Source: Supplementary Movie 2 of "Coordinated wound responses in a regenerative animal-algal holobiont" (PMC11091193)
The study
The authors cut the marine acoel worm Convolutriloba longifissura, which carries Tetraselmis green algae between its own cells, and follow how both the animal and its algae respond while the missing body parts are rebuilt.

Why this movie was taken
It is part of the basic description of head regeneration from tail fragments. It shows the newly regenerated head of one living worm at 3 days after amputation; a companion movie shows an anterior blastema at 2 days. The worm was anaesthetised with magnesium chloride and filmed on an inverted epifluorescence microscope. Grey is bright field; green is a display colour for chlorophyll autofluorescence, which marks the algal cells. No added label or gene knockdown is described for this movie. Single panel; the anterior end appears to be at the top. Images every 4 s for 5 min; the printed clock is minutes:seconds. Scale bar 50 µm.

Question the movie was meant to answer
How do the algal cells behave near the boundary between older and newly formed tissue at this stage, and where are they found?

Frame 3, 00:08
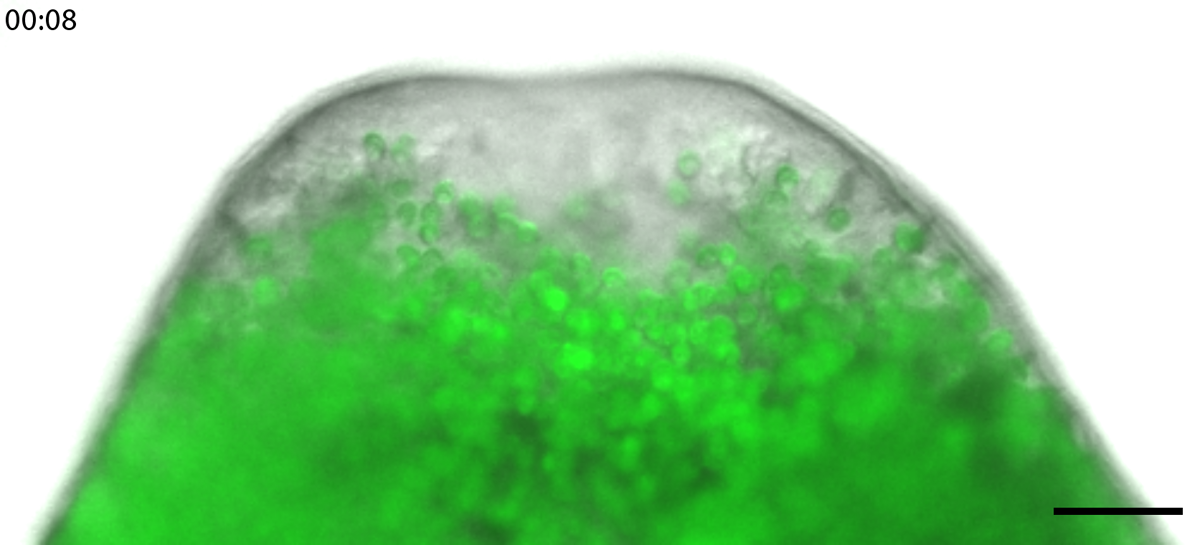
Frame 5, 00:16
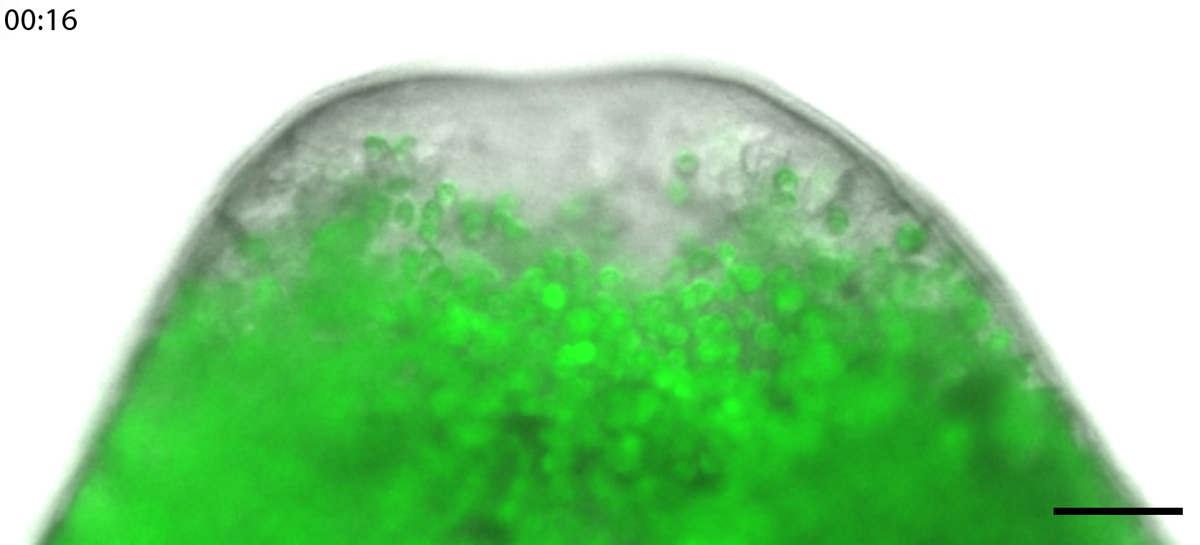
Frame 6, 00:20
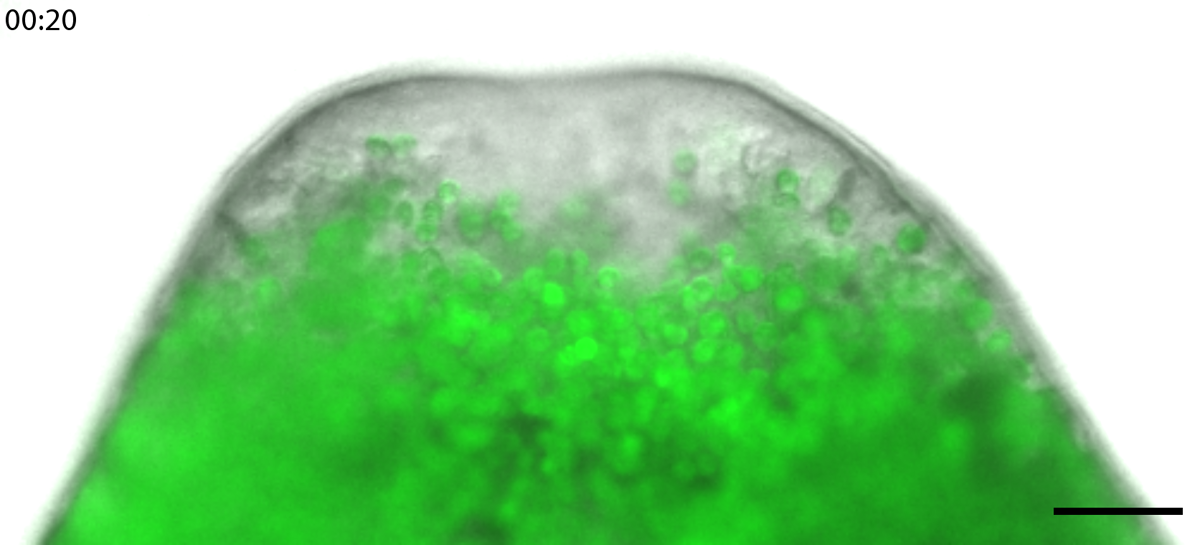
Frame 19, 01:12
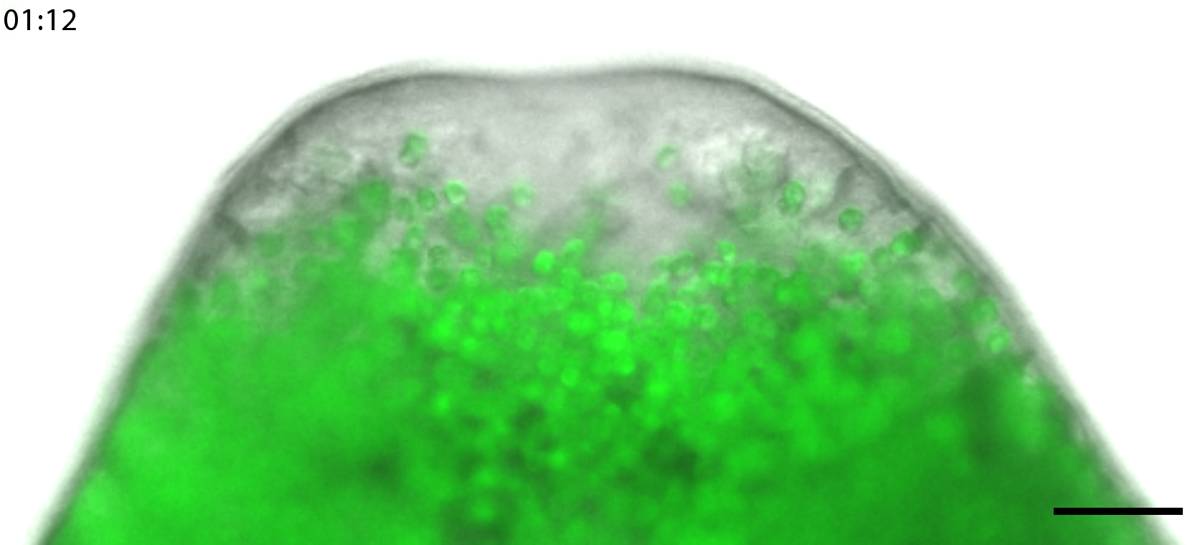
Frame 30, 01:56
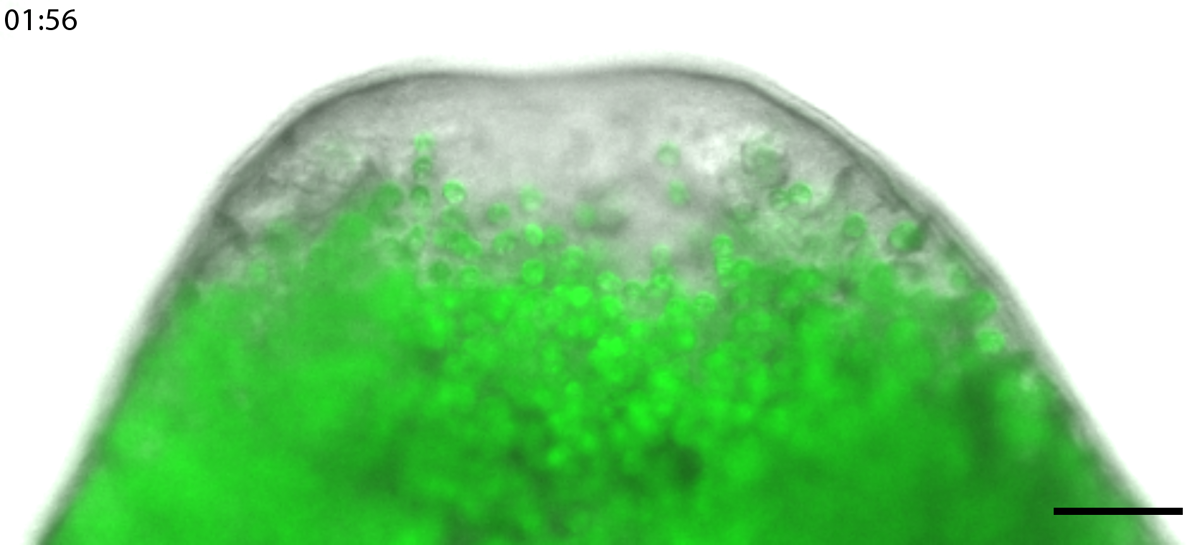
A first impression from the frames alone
One alga makes a directed forward run of over a minute, then stops, past neighbours that do not follow. Seen: a bright alga moves forward at roughly 0.2 µm/s from 00:36, leaves a bright neighbour it had touched, and nearly halts by 01:56. Two nearby algae gain 8-10 µm, while another goes inward and back. The head outline is steady, so whole-body drift is not the cause. Established: magnesium chloride suppresses nerve-driven muscle activity but need not stop cell motility. Inference: the run could be algal crawling, carriage by a motile host cell, or a narrow stream of parenchyma. The unequal distances keep all three open.

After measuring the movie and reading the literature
One alga runs forward into new head tissue
In one worm regrowing its head, an object tracked as one green algal cell moves about 20 micrometres forward in 80 seconds and then almost stops; the authors already highlight this very cell in their Figure 1i, and what moves it cannot be told from the movie.

The cause of this run cannot be tested here: there is no depth, no host label and no inhibitor. The movement itself is real in outline, and it is already the paper's own example.

In this worm, three days after losing its head, one alga near the border of old and new tissue moves 19.3 µm forward between frames 10 and 30, at about 0.25 µm/s on a nearly straight path, then slows to 0.05 µm/s. The head margin barely moves, and tracker noise is at most 1.4 µm. It is rare: 1 of 186 non-overlapping tracks travels 19 µm or more in 80 s, and 4 of 186 travel 15 µm or more.

Two parts of the description need correcting. Some neighbours advance: one alga behind gains 12-13 µm, and another bright alga runs 17.6 µm forward before turning aside and back. And the runner's identity is uncertain. Around frames 21-25 its image separates into two algae, one going forward and one returning, and tracks run backwards from the rear one merge with the same path. The smooth front path favours one cell, but only about the first 9.5 µm is free of this doubt. The published example passes through the same overlap.

Is it directed? Among the 186 tracks, long moves are 4 forward, 6 backward and 9 sideways. Against that, the mean is slightly forward, 0.65 +/- 0.34 µm overall and 0.95 +/- 0.45 µm near the border, so a weak bias is not excluded. Neighbour velocities are weakly correlated within 12 µm (0.09) and hardly at all beyond. A broad stream therefore finds no support in this movie, while coupling of touching algae remains. The two-day movie is less tidy: its tracks drift backward on average and keep weak correlation at some longer distances, with tissue drift uncorrected. One isolated alga there does move 14.3 µm forward past nearly still neighbours.

Crawling by the alga, carriage by a host cell and local squeezing all remain, because no host boundary around the runner could be followed. In a related acoel the algae lie outside host cells and send projections between muscle fibres, which makes movement between cells plausible but is not evidence here.

Fig. 1i marks this same alga from 0:40 to 2:00 (matched at), and the text and review file describe free movement and random dispersal, not directed migration. My counts are compatible with that but do not prove it. What is added is a speed, a slowing, counts from one worm and a caution about the overlap, so the score is low.

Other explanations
Motor, all untested and roughly equal: (a) carriage by a motile host cell, about 35%; no host outline around X could be followed in filtered bright field. (b) Algal crawling or shape change, about 35%; the one isolated alga in Movie 1 changes outline as it moves, but rotation would look the same. (c) Local squeezing of tissue, about 30%; a stream wider than about 12 µm finds no support in the main movie, but the alga following by 12-13 µm and the small short-range correlation keep a narrow one open.
Identity: (d) two overlapping algae read as one runner, about 25-30%; the first ~9.5 µm would still stand.
Other: (e) attraction to the new head: not shown; long moves are not mainly forward, though the border-zone mean is slightly forward. (f) Whole-body drift: excluded by the rim. (g) Tracker noise: excluded.

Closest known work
PMC11091193 (source, opened) is nearest: same cell, movie and interval, with the same reading of non-directed motility. Left as new: a speed, the slowing, neighbour statistics in one worm, and the overlap caution. PMC4183113 (opened by keyword): in the acoel Symsagittifera roscoffensis, Tetraselmis lies outside host cells and sends projections between muscle fibres and epidermal cells; no live algal movement in the passages returned. PMC6747060 (opening of abstract only): host control of symbiont motility in general. PMC5413350 (opening of abstract only): algae entering salamander cells, no comparable tracks seen.

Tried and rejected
First took alga Y (frame 9, x594,y341) as the target; it does not halt (9.9 µm in frames 30-40), so X fits better. Looked for host texture moving with X; none could be resolved, which is a failure of the test and not evidence of absence. The first population count (809 tracks) used overlapping windows, so X and Y recur in it; replaced by 186 non-overlapping tracks. The 80 s correlation at 4-12 µm on 43 pairs (-0.08, interval -0.29 to 0.15) is too thin to use alone. Movie 1's largest backward run (near x176,y80) lies in unresolved clumps and is not counted as a cell; its pixels are 2.3 times coarser, so its totals are not compared with the main movie.

